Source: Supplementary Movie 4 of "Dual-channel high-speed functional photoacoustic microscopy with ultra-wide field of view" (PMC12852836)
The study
The authors build a photoacoustic microscope in which two facets of one spinning hexagon mirror steer two laser beams and the returning ultrasound at the same time, and test it on mice, glassfrogs and zebrafish.

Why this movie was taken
It is part of the zebrafish demonstration. Wild-type (Ekkwill) larvae at 14 days post-fertilization swim in an open arena (22.5 × 24 mm in the paper; whether the whole arena is shown is unsure). The methods say larvae were given 0.01% MS222 to slow their movement. There is no added label: signal comes from tissue that absorbs the laser light, such as blood and pigment. Each image is built line by line, fast along one axis and slower along the other. Top panel: photoacoustic intensity. Bottom panel: the same view coloured by depth, from blue (deep) to red (shallow). Frame interval, total duration and scale bar length are not stated for this movie.

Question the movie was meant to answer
What can be seen of the larvae's positions, movements and depth over time across a wide field without immobilizing them?

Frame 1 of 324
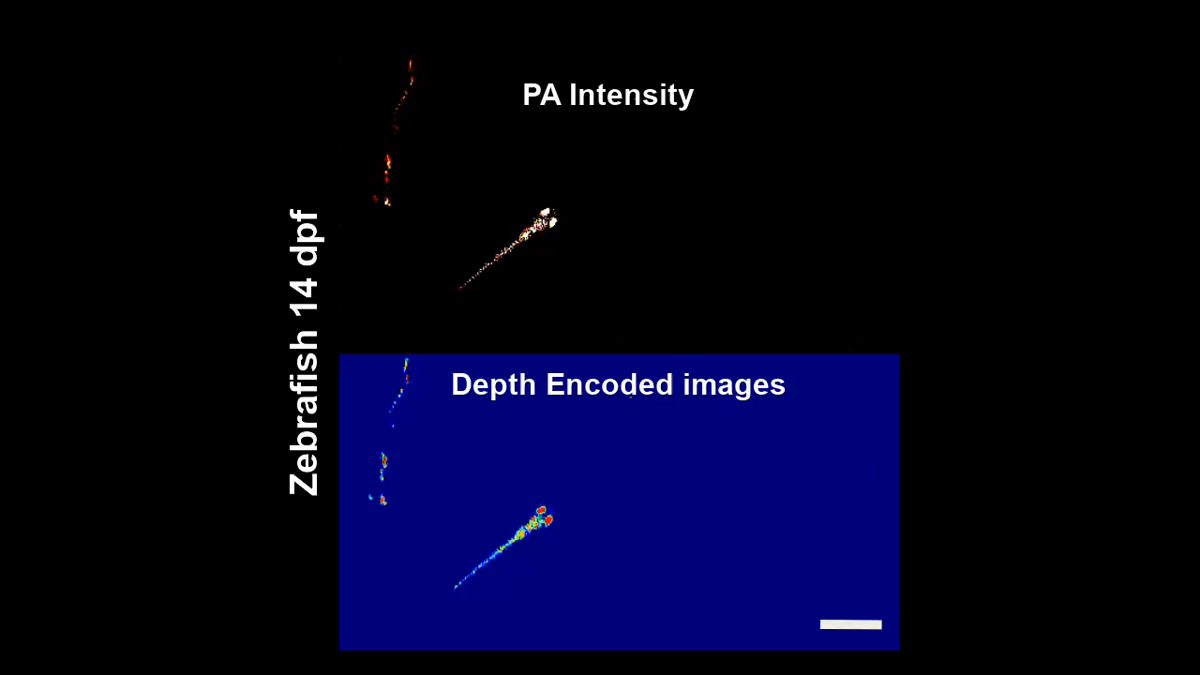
Two zebrafish larvae share an open arena, imaged only through what their own tissues absorb. At 14 dpf the strongest absorber is normally melanin, dense in the retinal pigment epithelium of the eyes and scattered in melanophores along the head, trunk and gut; haemoglobin adds some signal, but melanin can outshine vessels by some 30 dB in larval photoacoustic images (PMC6139000). Larvae this age usually swim in short bouts, with waves of trunk muscle contraction driving the tail, followed by glides, and they trim their depth with fins, posture and swim bladder. MS222 blocks mainly neural sodium channels and at standard doses spares muscle contraction itself (PMC4121177). The 0.01% given here is 100 mg/L, and 84 mg/L abolished touch responses and righting within about a minute in other larvae (PMC8996001), so it could do more than slow bouts, depending on when it was given. The movie asks how position, posture and depth change while the animals stay free.

The central larva is held straight, with no tail bend at this moment. Its paired eyes form two saturated patches, and pigment spots fill the head and anterior trunk before thinning to a single row down the tail. Its eyes map shallow and its tail deeper, suggesting a head-up tilt, although sparse, weak tail signal could exaggerate this. The second larva is fainter, broken and gently curved, with its probable head end marked by two small, unequal spots; it may lie out of focus or be rolled. One frame cannot show whether either is swimming.

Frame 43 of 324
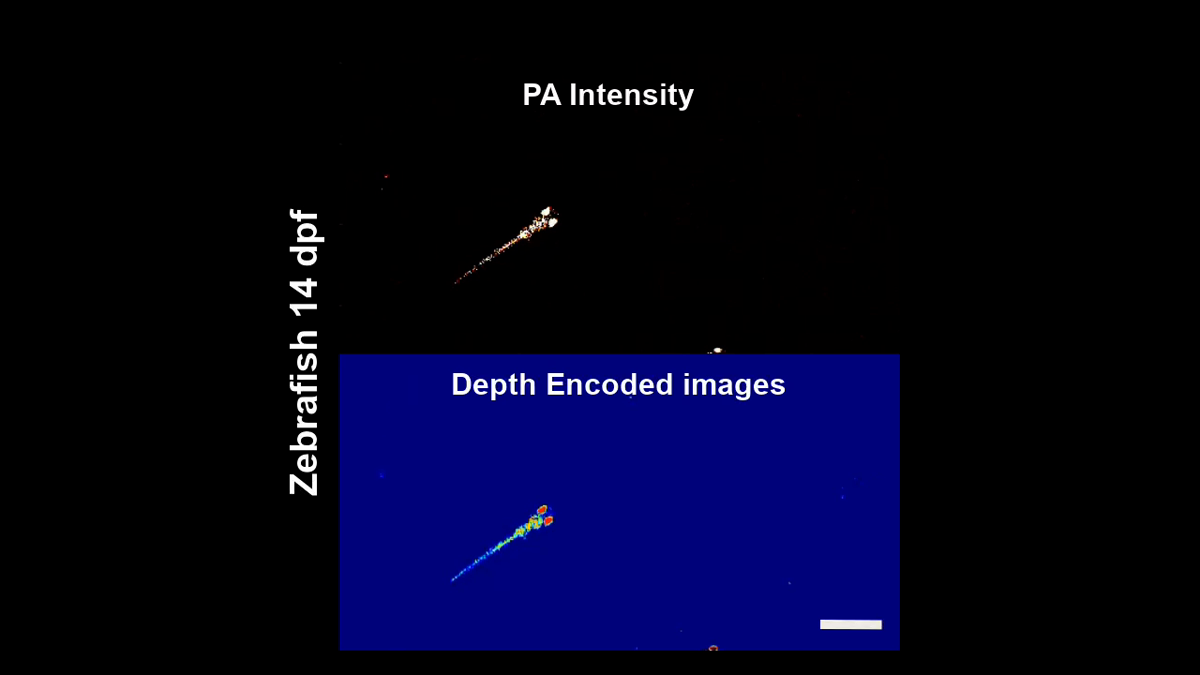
The two larvae now differ: one stays almost parked while the other drops out of detection. The second larva is lost by the very next view, leaving only faint traces of its outline. Yet weak specks reappear up to frame 43 close to where its head had been, so it may simply have sunk, rolled or left focus in place; a swim bout away, powered by alternating trunk muscle contractions, remains possible. A compact, strong, shallow absorber now sits at one arena edge, probably the pigmented eye or head of a larva only partly in view. Whether it is the same fish cannot be told, because no continuous path links them.

The central larva briefly changes posture at frame 13: its head lies about 5% of a body length from its usual place, one eye weakens, and its trunk pigment separates into two rows. A small roll would do this, and it is upright again by the following view. Otherwise its eyes hold their place while its straight tail swings gradually by a few degrees. It shows no sustained bend or forward travel, so slow drift or weak fin correction, perhaps under MS222, is more likely than a bout. Its shallow-eye, deeper-tail pattern persists, which supports the head-up tilt without excluding weak tail signal.

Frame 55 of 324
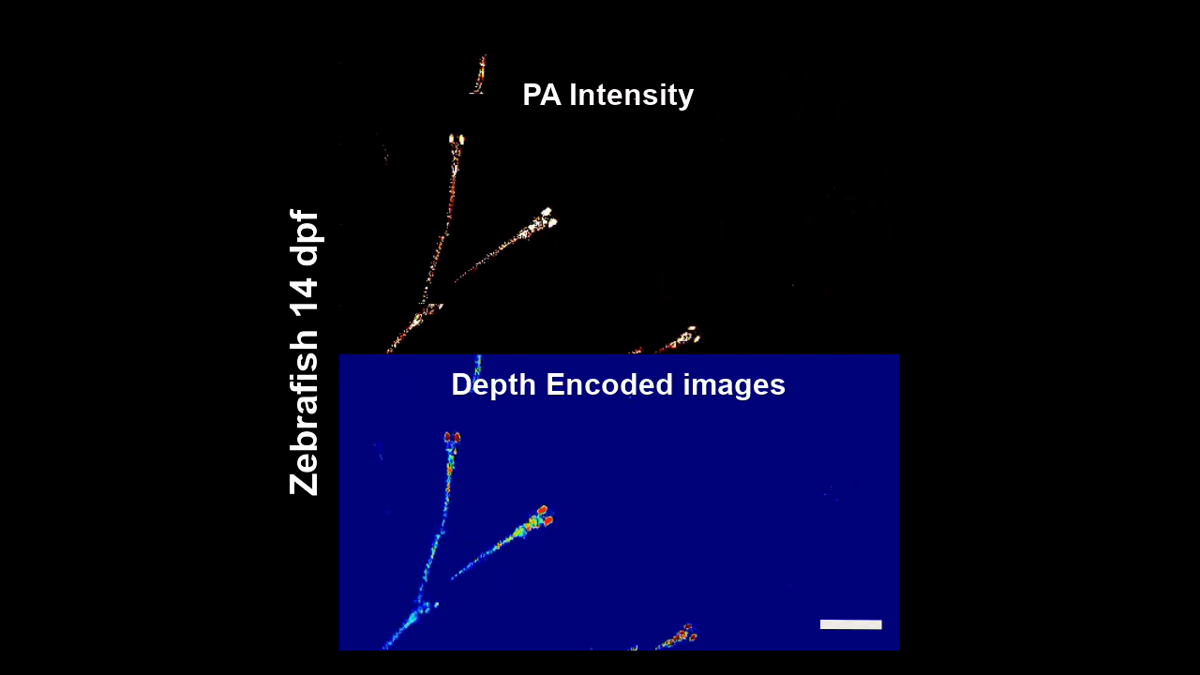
A larva on the central fish's tail side swims through in separate bouts, probably powered by alternating trunk muscle contractions. Paired eyes first entered at the arena edge, and now one image holds several cut pieces of fish in line: a head and trunk near that edge, a tail section, a nearly complete larva with two eyes well inside, and another body section at the opposite edge. The pieces break sharply, and the apparent overlong body is two sections joined at a step. Because the image is built line by line, one animal that paused and then darted ahead of the scan, by about half a body length or more each time, would be recorded repeatedly; steady swimming would stretch it smoothly instead. Several larvae remain possible. If the entering eyes belong to this fish, their shift from mid-depth to shallow suggests it climbed as it advanced.

The compact absorber at the same edge proves to be a larva's head: two shallow eyes and pigmented trunk came into view, then held position. The central larva barely moves despite its neighbour, showing no visible escape response, perhaps because MS222 dampens it.

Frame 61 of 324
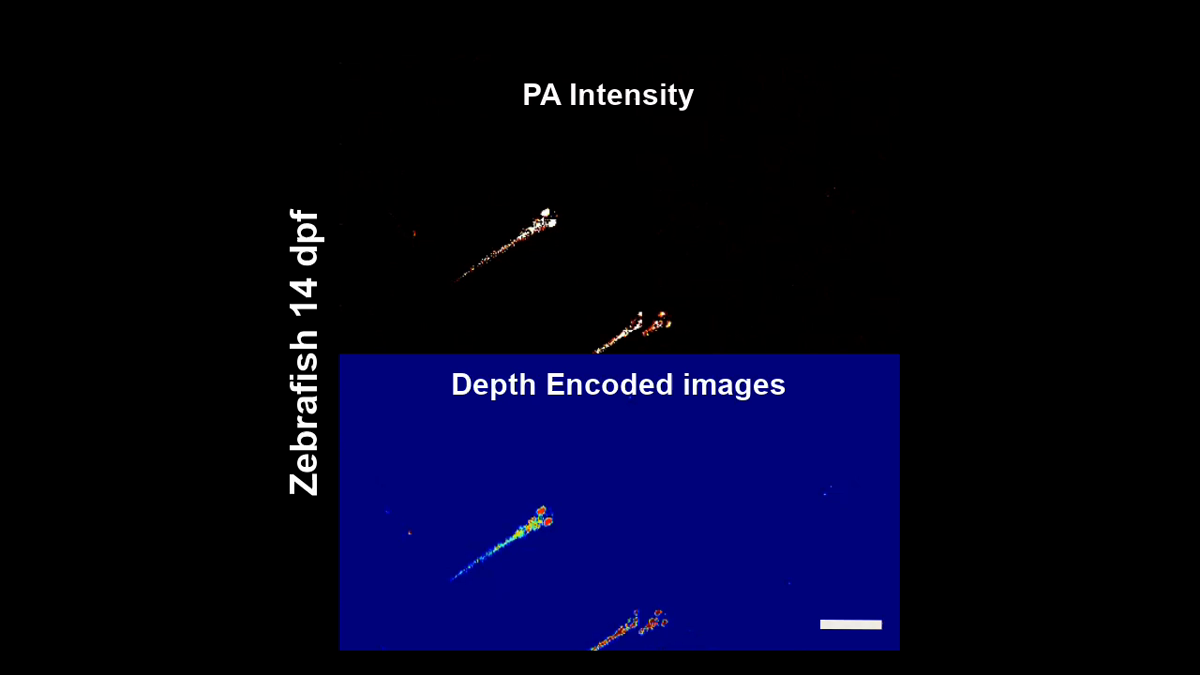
The larva on the central fish's tail side has left the detectable volume, taking every cut body piece with it. Their joint disappearance fits the idea that one darting swimmer produced them all, although a dive or several fish leaving together would look the same. A swim bout, driven by trunk muscle, remains the likeliest cause. A faint speck lies near its path, but a weak, deep trace was already present nearby while it swam past, so this may be another, barely detected fish.

The edge larva, parked until now, has shifted as well. A complete two-eyed head lies beside a longer trunk whose head is sharply cut off, both pointing the same way and both shallow. The cut runs straight along one image axis, so this is probably one animal repeated across a seam between two image parts, although movement during the scan or a second larva could look similar. The head lies back and to one side of its former place rather than ahead, so a push from the departing swimmer's wake or a turn is as plausible as forward swimming.

The central larva keeps its place, straight posture and shallow-eye, deeper-tail pattern, again without a visible response.

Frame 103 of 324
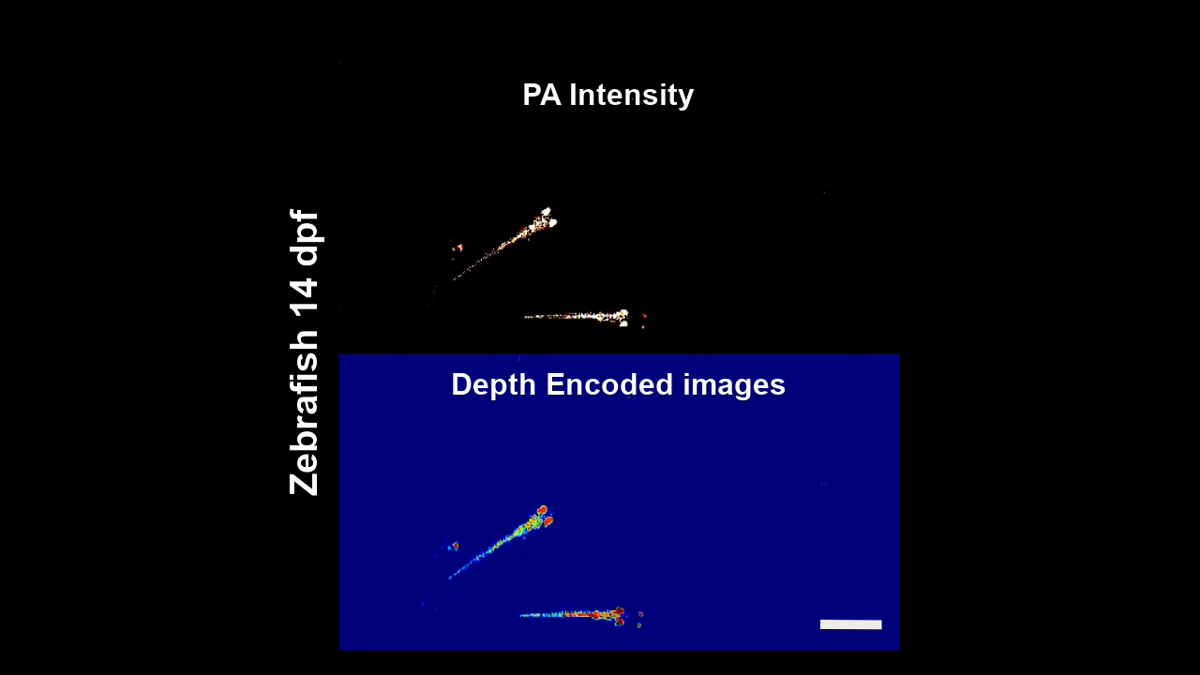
The edge larva is turning in place: its straight body yaws through roughly 35° while its head, after a slight shift back, stays nearly put and its tail swings fully into view. The yaw arrives as jumps of 8-14° between pairs of views that differ by only 1-2°, probably because the scan reverses at this edge and records it twice in quick succession. No strong C-bend appears, so gentle fin strokes or passive drift under MS222 is likelier than a tail-driven turn. Its head and trunk are shallow and its tail maps deeper, as in the central larva, again suggesting a head-up tilt. A second, fainter pair of eyes persists about a fifth of a body length ahead of the first through the whole turn, as a duplicate at a fixed image seam would.

Beside the central larva's tail, a faint fish comes gradually closer. It first hangs head toward that tail with its trunk on the far side of its eyes, as the lost second larva did, so it may be that fish returning to view. Its trunk later lies on the other side, suggesting it reversed heading, although two fish cannot be excluded. The central larva stays parked.

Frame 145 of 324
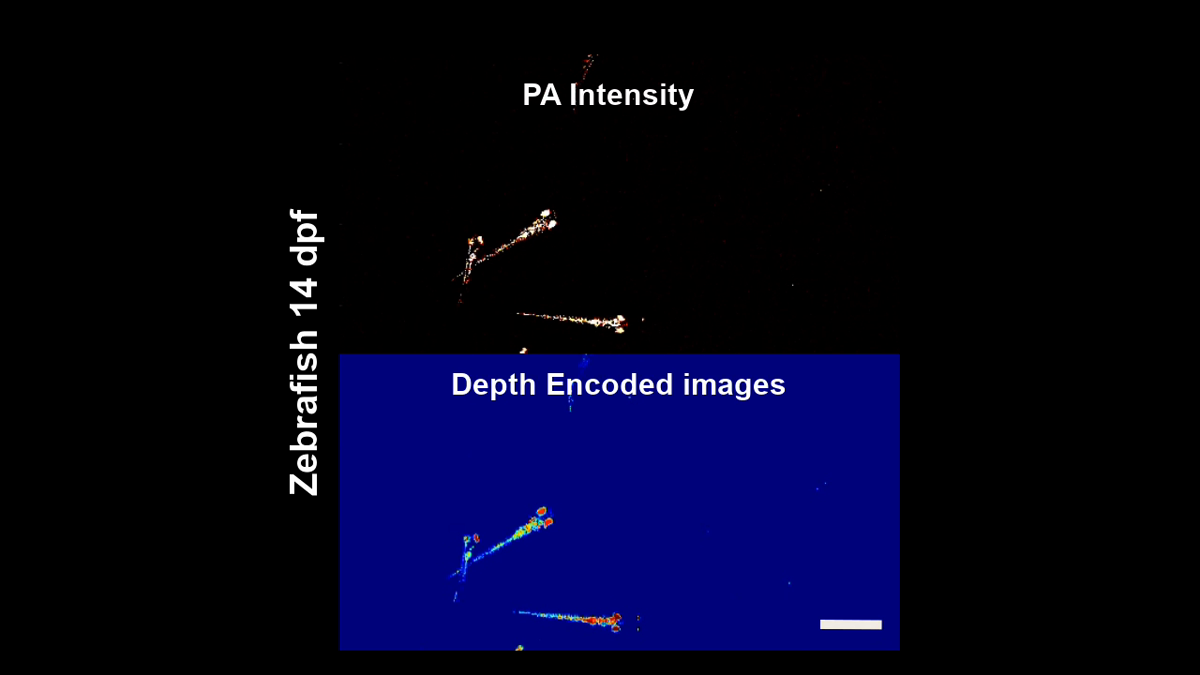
The faint larva by the central fish's tail is drifting slowly forward until the two bodies cross in projection. Its eyes creep along gradually with the trunk behind them, and it shows no second reversal of heading and no strong body bend. Such slow travel suggests gentle fin strokes or passive drift under MS222 rather than a bout. Its trunk comes and goes between views too abruptly for a posture change, so it probably sits near the detection limit. One eye now maps shallower than the other, hinting at a slight roll. Both bodies map fairly deep where they cross, so contact is possible, yet the central larva neither bends nor moves away.

The edge larva has yawed only a few more degrees, mostly late. The extra eye pair ahead of it flickers and fades while its head stays put, supporting a duplicate.

A faint, deep body appears intermittently at the opposite edge, and a compact absorber, probably a pigmented head, enters behind the edge larva. More than three larvae may therefore share the arena.

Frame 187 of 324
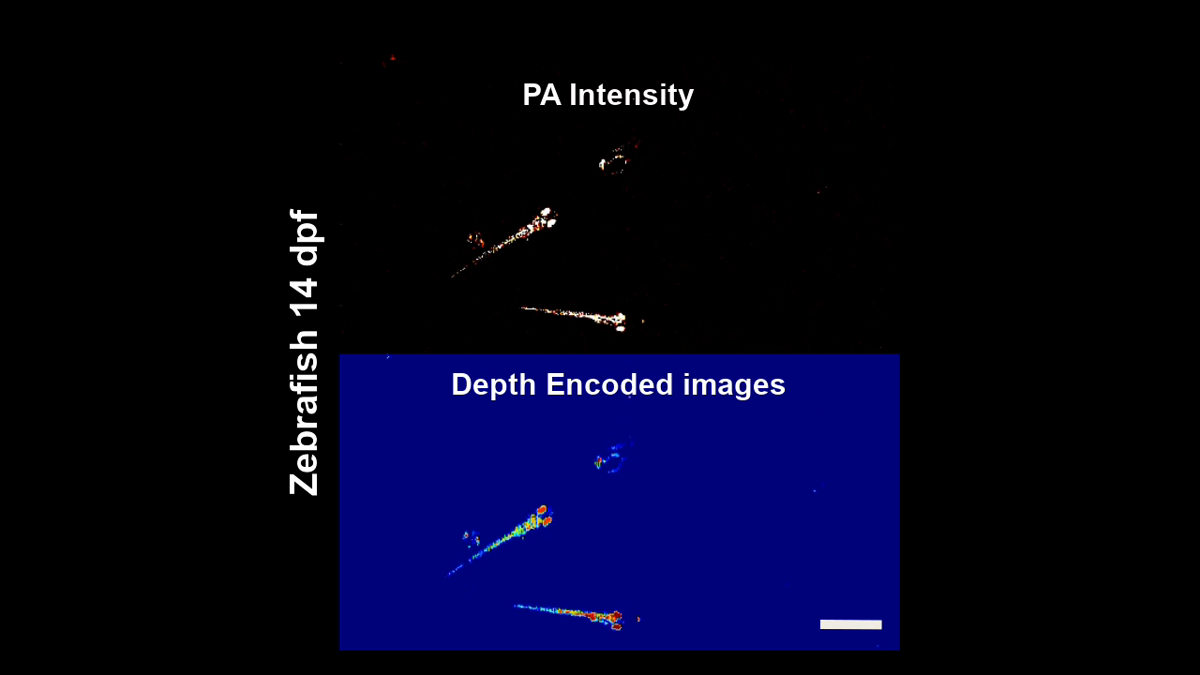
The larva from the opposite edge is the active one now, moving into the arena toward the central fish's head. At first its faint, deep body shows with the eyes nearer the edge, and head and trunk shift inward together without that heading reversing. This looks more like sideways or backward drift than a forward bout, perhaps under MS222. By frame 181 its body has yawed through roughly 60° as its head swept across, so the trunk trails to the other side of the eyes. A one-sided trunk contraction, weak fin strokes or passive rotation could do this, but no bend is caught. It last appears as a compact, ring-like cluster, strongest on one side, with no tail visible, as a partly detected head would. Its eyes map shallow and its trunk deep, but signal strength changes too, so a steady climb is not shown.

The larva by the central fish's tail has stopped advancing: its eyes stay put while its trunk repeatedly appears and vanishes. One eye's shallow reading comes and goes with the trunk, so a real roll is doubtful. The central and edge larvae hold position and posture, with no visible response to the newcomer. The compact absorber behind the edge larva leaves view early.

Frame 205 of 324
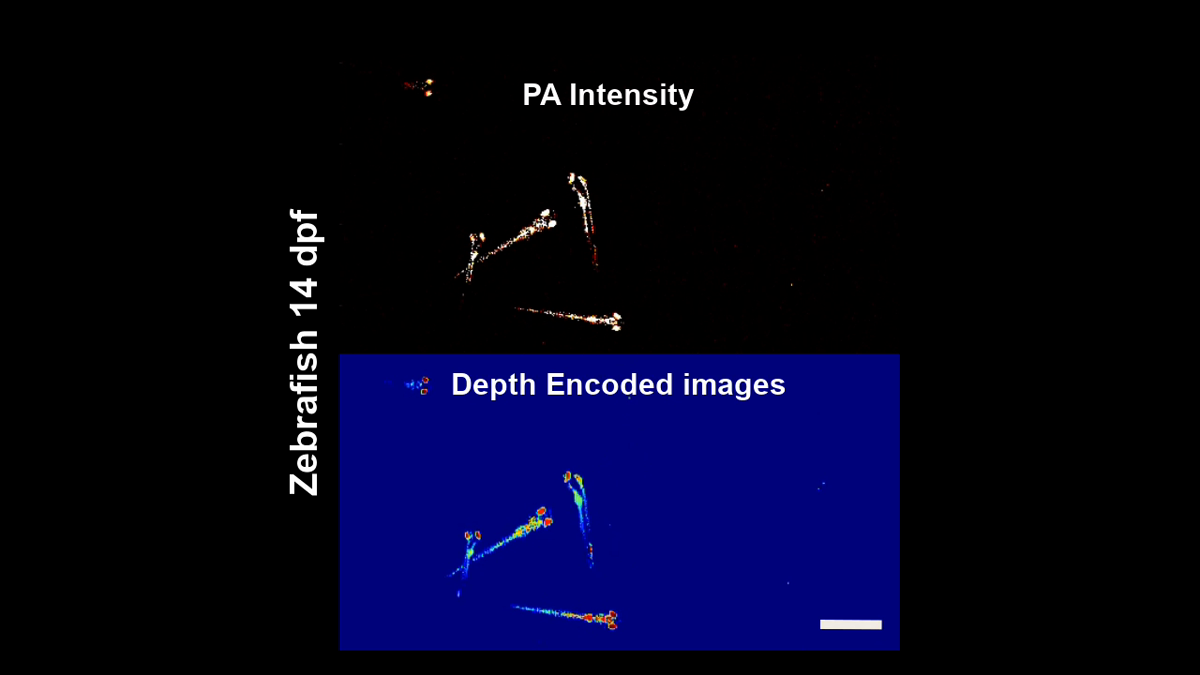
Five larvae are now visible at once, and two are on the move. The newcomer shifts further inward beside the central fish's head, and its ring-like cluster gives way to a whole body, so the ring was probably a partly detected head. Its eyes still face the edge it came from while its tail hangs inward, supporting backward drift over a forward bout. Its body angle swings both ways without a strong bend, consistent with weak fin correction or passive yaw.

By contrast, another larva enters slowly at the far corner eyes first, trunk trailing, and turns slightly as it comes, as in gentle forward swimming, though drift remains possible.

The larva by the central tail stays put; its trunk and shallow eye signal return and vanish together in alternating views, suggesting changing detection, not rolling or diving. Shallow eyes with deeper trunks recur in all five fish, so my head-up tilt may partly reflect stronger eye absorption, unless they share that posture under MS222.

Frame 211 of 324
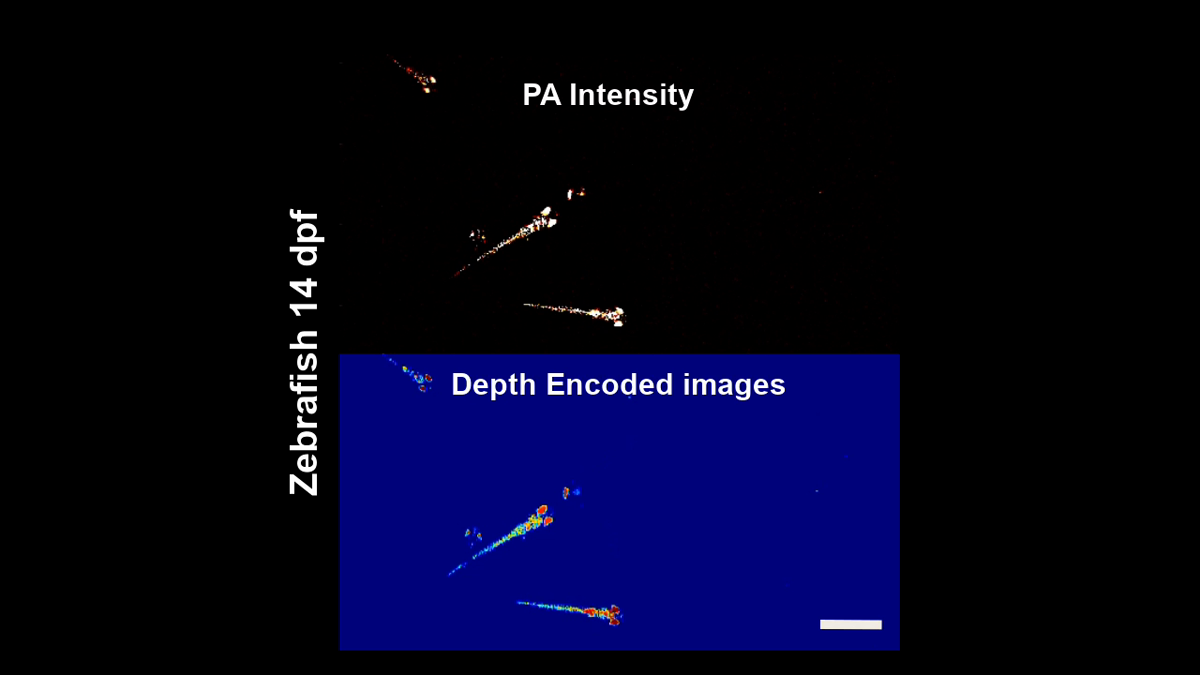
The larva at the far corner swings back: its head stays almost in place while its straight body yaws through roughly 30°, pointing the fish more toward the arena's interior. This returns it to within a few degrees of the heading it had two views earlier, so it is rocking rather than making a net turn. Its tail is now visible out to the edge, with some mid-depth spots along a trunk that mapped deep before. No C-bend is caught, so gentle fin strokes or passive yaw probably turned it, though a brief bend between views could be missed.

The newcomer's eyes have shifted further inward, extending the apparent tail-first drift, although its trunk is no longer detected to confirm its heading. One eye still maps shallow and the other deep, which could mean a roll or simply weak signal.

The larva by the central tail loses its trunk in the same view while its eyes fade in place. The shared loss favours changing detection over two simultaneous dives. The edge larva's shift of a few hundredths of a body length repeats in alternate views, so it is probably a scan offset. The central larva remains parked.

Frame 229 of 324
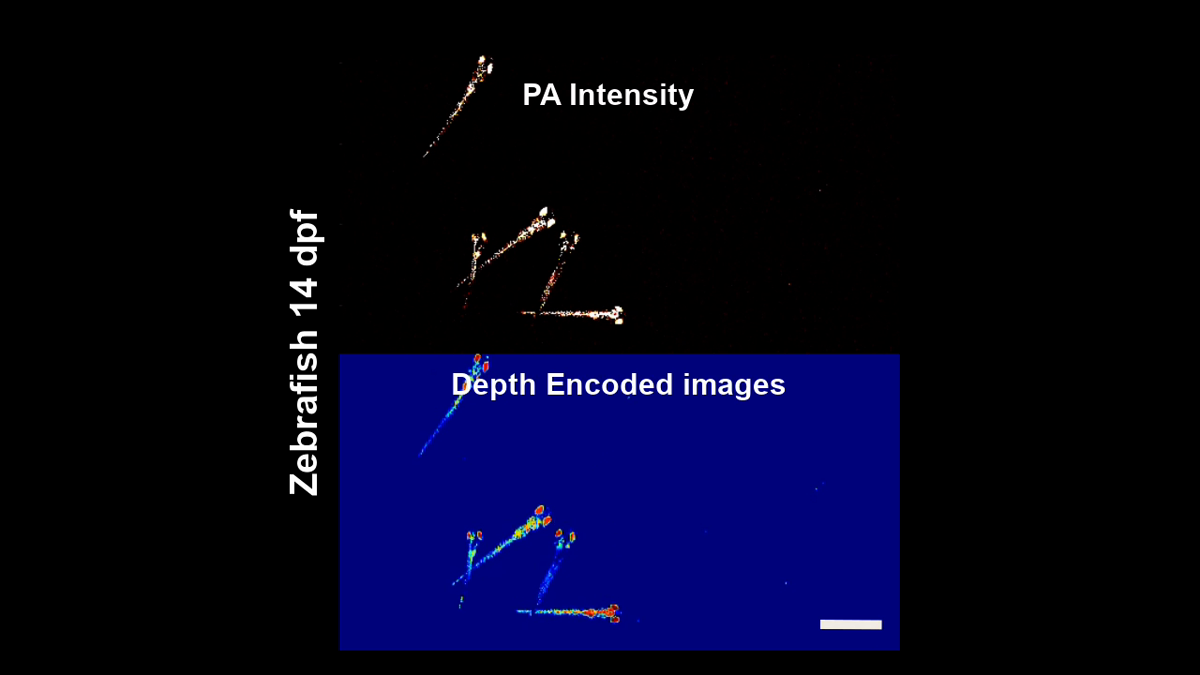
The far-corner larva has made the largest reorientation so far. Its straight body first swings one way, then back past its earlier angle, and between two consecutive views its heading turns by roughly 120° and its head moves about half a body length, so its head now points at the arena edge and its tail inward. Even compared with the view two steps earlier, which removes any alternation between scan passes, it has turned by about 65°. A brief tail bend followed by a stroke, powered by one-sided trunk muscle contraction, would do this, but no bend was caught and replacement by another fish is possible. Its eyes map shallow before and after, so no rise is shown.

The newcomer drifts tail-first past the central fish's head, then yaws until its deep-mapping tail crosses the edge larva's tail in projection. Contact is uncertain; the edge larva only yaws about 6°, starting before the crossing. Both newcomer eyes now map shallow, weakening the suggested roll. Its trunk and that of the larva by the central tail vanish and return in the same views, again pointing to changing detection. The central larva remains parked.

